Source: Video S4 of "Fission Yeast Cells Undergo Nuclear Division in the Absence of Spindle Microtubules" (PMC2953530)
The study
The authors depolymerise microtubules in fission yeast (Schizosaccharomyces pombe) with the drug carbendazim (MBC) and examine what happens to the nucleus, spindle pole bodies and chromosomes. They use the temperature-sensitive mutant cdc11-119, which does not complete cytokinesis at high temperature, so a septum does not cut through the nucleus.

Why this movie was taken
To follow spindle pole bodies and kinetochores together in living cells. The cdc11-119 cells carry Sad1-DsRed (red, spindle pole bodies) and Ndc80-GFP (green, kinetochores of all three chromosomes); overlap looks yellow or orange. Cells grown at 25°C were shifted to 36.5°C for 3 h in 50 µg/ml MBC, then filmed at 36°C with MBC still present. Single merged panel, several cells in view. The caption gives one frame every 15 s for 10 min, but the file has 70 frames, so the exact time per frame is uncertain; no clock is printed. Scale bar labelled 15 (unit not printed, probably µm).

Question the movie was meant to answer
How do the number and positions of the spindle pole body and kinetochore signals, relative to each other, behave over time in MBC-treated cells?

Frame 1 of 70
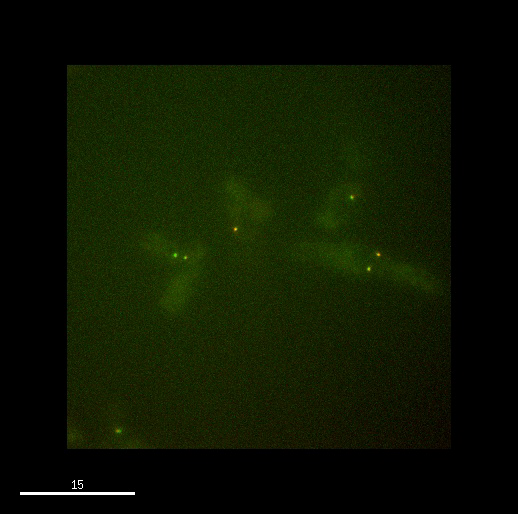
Each fission yeast nucleus carries a spindle pole body (SPB), marked here by Sad1-DsRed. The SPB sits on the envelope in interphase and is inserted into it for mitosis (PMC5981266). In interphase the centromeres of all three chromosomes cluster beneath it, so their Ndc80-GFP kinetochores and Sad1 form one overlapping spot. Normally, centromeres leave the SPB during mitosis and return in anaphase (PMC9616734), while microtubules between the duplicated SPBs build a spindle inside the intact envelope, capture the kinetochores and pull sister chromatids apart. MBC removes those microtubules, and cdc11-119 prevents a septum from cutting the nucleus. The experiment therefore asks what SPBs and kinetochores do without a spindle.

After 3 h in MBC, the cells are not all in the same state. The central cell and the one at the lower edge each show a single compact spot where Sad1 and Ndc80 largely coincide, as expected for clustered centromeres at unseparated SPBs. In the upper-right cell the two signals sit side by side, still closely associated. Two other places hold paired spots: about 1.4 µm apart on the left, and about 2.3 µm apart near the middle of the elongated cell on the right. Every paired spot carries both markers. The left pair differs mainly in its Ndc80, which is richer in one spot, while that spot's Sad1 is only modestly weaker than its partner's. Both pairs are therefore probably separated SPBs, each with kinetochores. One frame cannot establish cell-cycle stage, and faint outlines leave open whether each pair shares a nucleus.

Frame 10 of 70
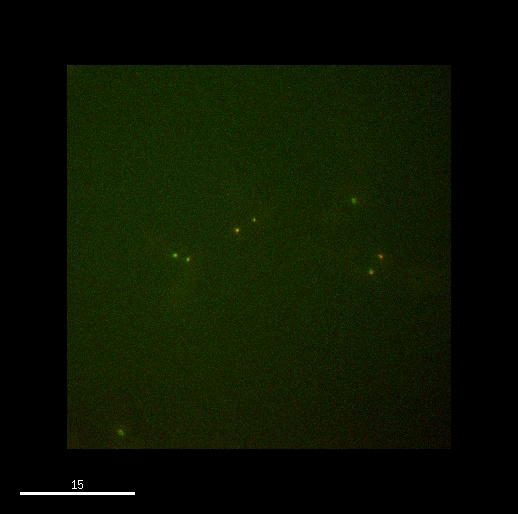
The central cell now carries two separate Sad1/Ndc80 foci about 2.6 µm apart, so the earlier single spot may not have been its full complement of SPBs and kinetochores. The second focus first emerges faintly, already about 2 µm away, and then brightens while the original stays compact. A split would have started at the original spot, so this is more likely an existing SPB with attached kinetochores moving into focus.

The left pair better fits real separation: its two foci drift apart gradually, from about 1.3 to 1.8 µm. If they share a nucleus, the movement is far slower than spindle elongation and could reflect SPBs shifting with the nuclear envelope, although rotation into the focal plane would look similar. The right pair barely changes, at about 2.3–2.4 µm, and the upper-right and lower cells keep their Sad1 and Ndc80 together. Kinetochores thus mostly stay close to SPBs despite MBC. Fading cytoplasmic haze is probably photobleaching.

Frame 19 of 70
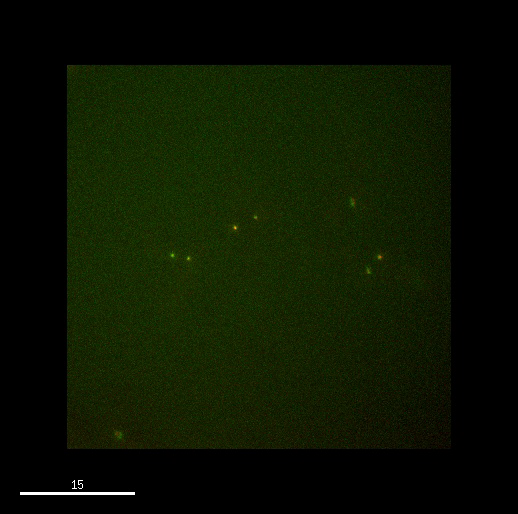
The single SPB-kinetochore spot in the lower-edge cell begins to come apart, while the left and central pairs keep separating under MBC. Ndc80 in the lower-edge cell broadens and then resolves into two unequal lobes roughly 0.6–0.7 µm apart. Sad1 stretches along the same axis, so the SPB signal itself is probably parting and taking kinetochores with it. Centromeres loosening around a single SPB, or a stacked pair turning into view, could look similar at this stage.

The left foci go from about 1.8 to 2.1 µm apart, extending their earlier slow drift, and the central foci from about 2.6 to 3.0 µm, with fluctuation. If each pair shares a nucleus, envelope remodelling or movement could carry the SPBs apart without a spindle, though nuclear rotation remains possible. Each focus in these pairs stays compact, suggesting that its kinetochores travel as a group. The second central focus dims and then recovers, as expected for movement through the focal plane.

The upper-right cell's Ndc80 stretches into a short streak, about 0.6 µm between its ends, beside Sad1. The lower focus of the right pair changes from a compact spot into an irregular Ndc80 patch around a more compact Sad1, while its partner stays compact. Centromeres there may be loosening at their SPB, although local defocus could contribute.

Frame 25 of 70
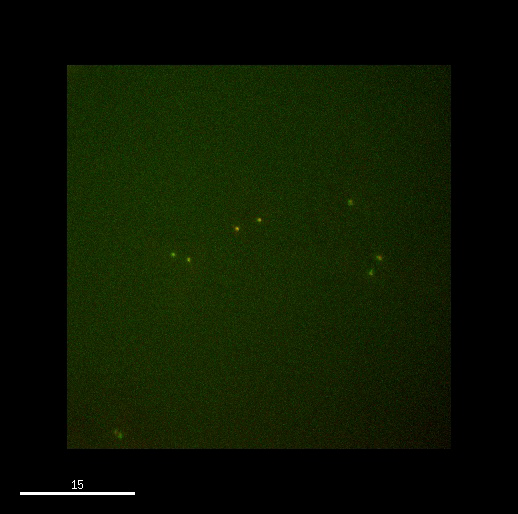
The lower-edge cell's spot is now resolving into two SPB-kinetochore foci. Its Ndc80 lobes move from about 0.7 to between 0.8 and 0.9 µm apart, and Sad1, until now a single elongated spot, also begins to show two peaks on the same axis, about 0.5–0.6 µm apart. A kinetochore cluster simply slipping off one SPB would leave Sad1 behind as a single spot, so duplicated SPBs moving apart with a share of kinetochores each is the better reading. The Sad1 peaks lie slightly inside the Ndc80 ones.

The pairs that were already separate mostly jostle around a roughly constant spacing. The left foci hold near 2.1 µm. The central pair falls to about 2.7 µm, then returns to about 3.1 µm, so part of its earlier increase was probably fluctuation. Such back-and-forth movement suits SPBs carried by a moving or rotating nuclear envelope better than a spindle pushing poles apart. The dimmer central focus brightens with Sad1 and Ndc80 together, supporting an SPB with attached kinetochores that had been partly out of focus.

Elsewhere, loosened kinetochores do not scatter further. The upper-right Ndc80 streak rounds up beside Sad1, and the irregular patch in the right pair tightens slightly while spacing stays near 2.3 µm. In those two cells the centromeres may have loosened reversibly, or simply turned in view.

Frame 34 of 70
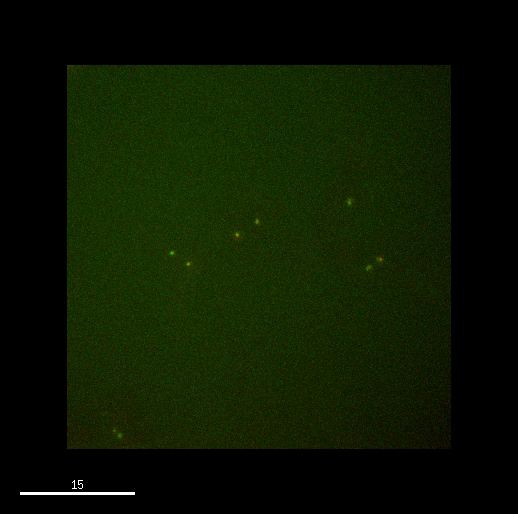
The lower-edge cell completes the split of its spot into two foci about 1 µm apart, while the other SPB-kinetochore units mostly reorient. Both lower-edge foci contain Ndc80 and both contain Sad1. Sad1 is shared about equally, but one focus holds roughly twice the Ndc80 of the other. Duplicated SPBs have therefore probably parted without a spindle, each keeping kinetochores, although a stacked pair tilting into view cannot be excluded.

The central pair swings one way and partly back, its spacing wavering around 2.8–3.4 µm; the left and right pairs turn too. Pairs turn in different senses, so this is not whole-field drift and probably reflects nuclear or envelope movement in MBC. The left foci also widen from about 2.1 to 2.5 µm, while the right pair shortens to about 1.9 µm, perhaps because it tilts in depth. In both the left and central pairs, each focus travels as one unit.

Elsewhere, kinetochores flex within their clusters. The upper-right Ndc80 stretches again into two lobes about 0.4–0.5 µm apart beside faint Sad1, and the lower focus of the right pair also becomes lobed around its Sad1. This suggests loosely held centromeres that do not scatter.

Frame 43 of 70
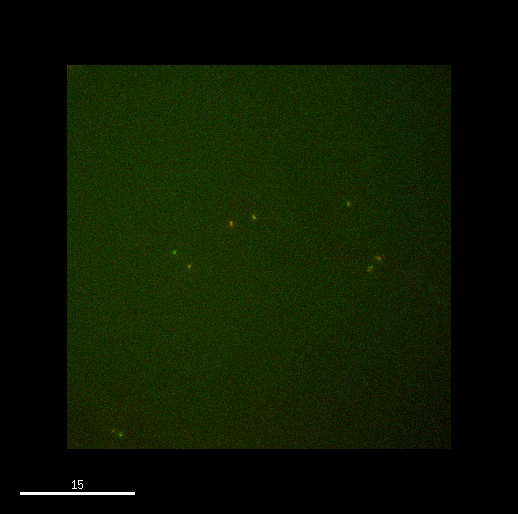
The central cell's two SPB-kinetochore units shift abruptly together, so the nucleus carrying them, or the whole cell, has lurched. After holding nearly still, one unit jumps about 1.7 µm between consecutive frames and the other moves about 0.7 µm in roughly the same direction. Their axis swings by about 20°, yet their spacing stays near 3 µm, so this is not spindle elongation. The neighbouring left pair does not jump, ruling out a stage shift. Sad1 and Ndc80 stay together in both units to within about 0.1 µm, so the kinetochores survive the jolt attached or very close to their SPBs.

The lower-edge cell's two foci edge slightly farther apart, to about 1.1 µm. Sad1 and Ndc80 now sit at the same place within each focus, as expected for two SPBs that each keep kinetochores; one still holds about twice the Ndc80 of the other. The left pair's separation pauses near 2.5–2.6 µm as its axis turns, and the right pair stays near 1.9–2.0 µm, with Ndc80 still lobed around Sad1 in its lower focus. The upper-right kinetochores tighten again.

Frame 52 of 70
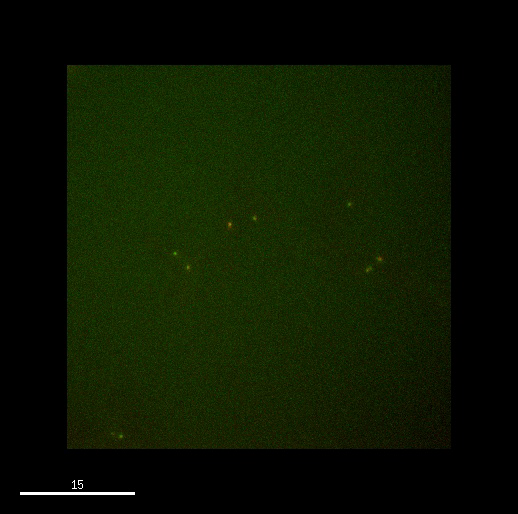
The SPB-kinetochore units have settled into a nearly steady arrangement, with no further lurch like the central cell's earlier jump. The central pair widens slightly, from about 3.1 to 3.4 µm, then holds. Midway, both of its units shift about 0.5 µm or more the same way and return, while the left pair stays almost still. This shared movement suggests that one nucleus or the cell itself is jostling, since a spindle would drive the units in opposite directions. Sad1 and Ndc80 remain together in both central units throughout.

The lower-edge cell's two foci stop separating and hold at about 1.1 µm, each with Sad1 and Ndc80 at the same place. Their parting has thus ended far short of the several micrometres an elongating spindle would produce. The left pair stays at about 2.5 µm and turns slightly, so its earlier slow drift has not resumed; the right pair remains near 2.0 µm, with Ndc80 still lobed in its lower focus. No kinetochore cluster visibly scatters or splits in this interval.

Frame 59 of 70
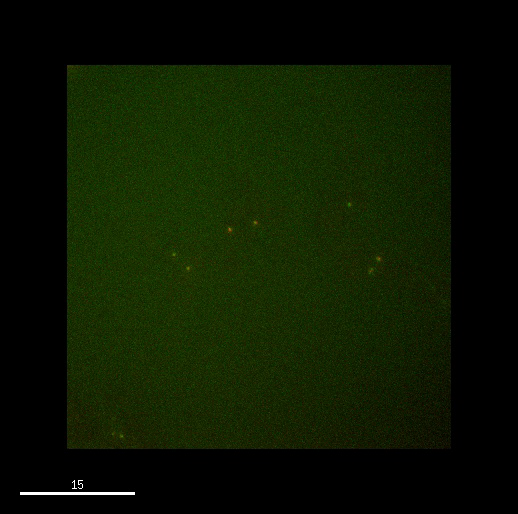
The SPB-kinetochore units keep their number and nearly their spacing under MBC while the nucleus or cell carrying the central pair is jostled, as expected if nothing is driving the poles apart. Both central units shift the same way, by about 1 and 0.5 µm, largely return in the next frame, then make a similar excursion of about 0.6 µm at the end. Their spacing stays near 3.3–3.5 µm and the left pair barely moves, which argues against stage drift. Sad1 and Ndc80 stay together in each central unit, so the kinetochores appear to remain tethered through these jolts.

The left pair holds at about 2.5 µm. Ndc80 in its upper focus dims toward a more mixed signal, probably through bleaching or defocus. The right pair turns by roughly 10° and shortens slightly from about 2.0 to 1.8 µm, its lower focus still irregular. The lower-edge foci stay about 1.1 µm apart, and both still carry Sad1 and Ndc80, which supports two separated SPB units rather than kinetochores detached from one SPB.

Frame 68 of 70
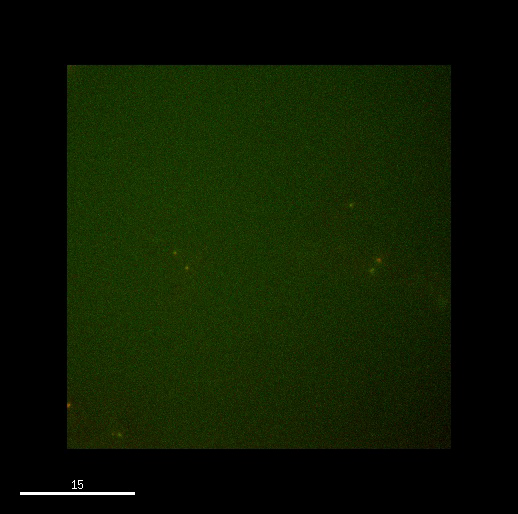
The central cell almost certainly comes loose and floats away, taking both SPB-kinetochore units with it. They travel side by side in the same direction, slowly at first, then about 5–7 µm per frame, and have left view by frame 65. This is much farther than movement within a nucleus a few micrometres wide would allow, while the other cells stay put. The earlier lurches of this pair were therefore probably the poorly attached cell jostling, rather than movement of its nucleus or envelope. Both units smear into streaks carrying Sad1 and Ndc80 as they move, which reflects motion during acquisition, not kinetochore declustering; the apparent widening to about 4 µm is equally unreliable.

In the cells that remain, the left units stay about 2.5–2.6 µm apart. The right pair closes modestly to about 1.7 µm, and the lower-edge foci ease back from about 1.1 to a little over 0.9 µm, still as two foci with both markers, perhaps through tilting. No pair moves apart, consistent with no working spindle. A Sad1-rich spot comes into view at the left border in frames 63–65, is absent for two frames and returns in frame 68, so it probably belongs to another cell that is itself moving.

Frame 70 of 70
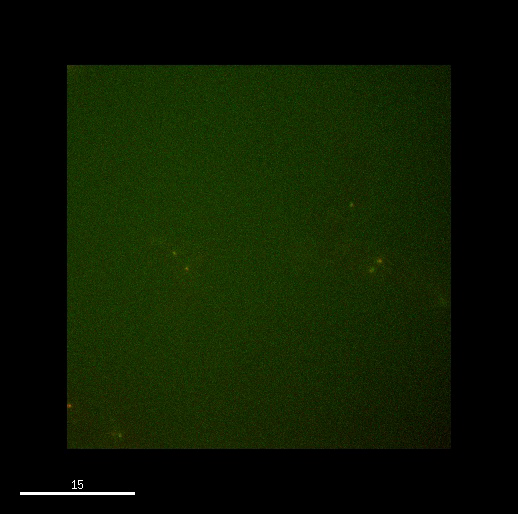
The remaining cells hold their SPB-kinetochore arrangement to the end. The left units stay about 2.5 µm apart, the right pair about 1.6 µm and the lower-edge foci about 0.8–0.9 µm, with no change beyond frame-to-frame flicker.

Over the whole movie, the lower-edge cell gives the clearest event. One spot resolved into two, and each carried both Sad1 and Ndc80, so duplicated SPBs probably parted slowly with kinetochores on both. Elsewhere kinetochores mostly remained compact clusters at or near Sad1, so each SPB probably keeps its centromeres tethered without microtubules. The left pair's early, slow widening from about 1.4 to 2.6 µm is a second candidate for spindle-independent separation, perhaps through envelope remodelling. Rotation of an already separated pair could mimic either case. Without an envelope or bulk-chromatin marker, the movie cannot show whether paired units share a nucleus or whether sister chromatids have separated.

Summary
In fission yeast, SPBs sit at the nuclear envelope. Interphase centromeres cluster beneath them, and spindle microtubules normally separate SPBs and sister kinetochores. Here MBC removes microtubules. Times are approximate: the first assumes 10 min in total, the second 15 s per frame.

Kinetochores stayed mostly as compact clusters at or near Sad1. The lower-edge cell's single spot broadened, resolved into two foci between about frames 16 and 34, and reached about 1.1 µm by frame 43 (6 or 10.5 min); both foci carried Sad1 and Ndc80. They held there, then eased to 0.8–0.9 µm. The left pair widened from about 1.4 to 2.6 µm by frame 34 (5 or 8 min), then stopped. The central cell's second unit appeared by frame 10, probably by entering focus; the spacing then wavered near 3 µm. Its later jolts probably reflect poor attachment, because the whole cell left view by frame 65 (9 or 16 min). The right pair moved closer, from about 2.3 to 1.6 µm. The upper-right kinetochores flexed, then tightened beside faint Sad1.

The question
The movie largely answers the question for number and position. Four cells or cell groups end up with two separate foci, each with Ndc80 and Sad1, so kinetochores are shared between two SPB sites rather than scattered. Frames 10, 25 and 43 show this best: in the lower-edge cell one spot becomes two, with both markers parting along the same axis. Frames 1, 19 and 34 show the left foci moving apart while each stays compact. Both movements are slow and stop within 1–3 µm, unlike the spindle in the companion control without MBC (Video S1), which elongates past 7 µm. In a companion MBC movie with an envelope marker (Video S5), one Ndc80 cluster likewise parts into two, about 1.1 µm apart, within what looks like a single nuclear outline. A published commentary on this study describes the same behaviour: centromeres stay clustered with SPBs that slowly move apart (PMC2953529). The central and right pairs show no sustained separation. This movie alone cannot exclude rotation of already separated units, or show whether partners share a nucleus or carry complete chromosome sets.

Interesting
1. Separation stops at different distances: about 1.1 µm in the lower-edge cell and 2.5 µm in the left pair. A mean nuclear volume of 7.3 µm³ (PMC9410708) implies a diameter near 2.4 µm, so the envelope may limit the left pair. The central pair, at 3.0–3.4 µm, exceeds this and would need an enlarged or deformed nucleus, or two nuclei. Confidence is low to moderate. Three-dimensional imaging with an envelope marker would distinguish these.

2. Partner foci differ in their Sad1 to Ndc80 ratio. In the left pair at frame 1, and in the lower-edge pair after it splits, one focus has clearly more Ndc80 although both have Sad1. Kinetochores may be unequally shared, or the older SPB may hold more matured DsRed, which matures slowly. Focus and bleaching also contribute; confidence is moderate for the asymmetry, low for its cause. Tagging individual centromeres and using a fast-maturing Sad1 label would test this.

3. As the lower-edge spot splits, its Sad1 peaks lie slightly inside the Ndc80 peaks and later coincide with them, while Ndc80 clusters elsewhere loosen into streaks or lobes, sometimes reversibly (upper-right cell, frames 16–43). Centromere tethering may be flexible, though defocus and tilt could mimic it; confidence is low to moderate. Faster z-stacks, with mutants that weaken centromere–SPB linkage, would test it.

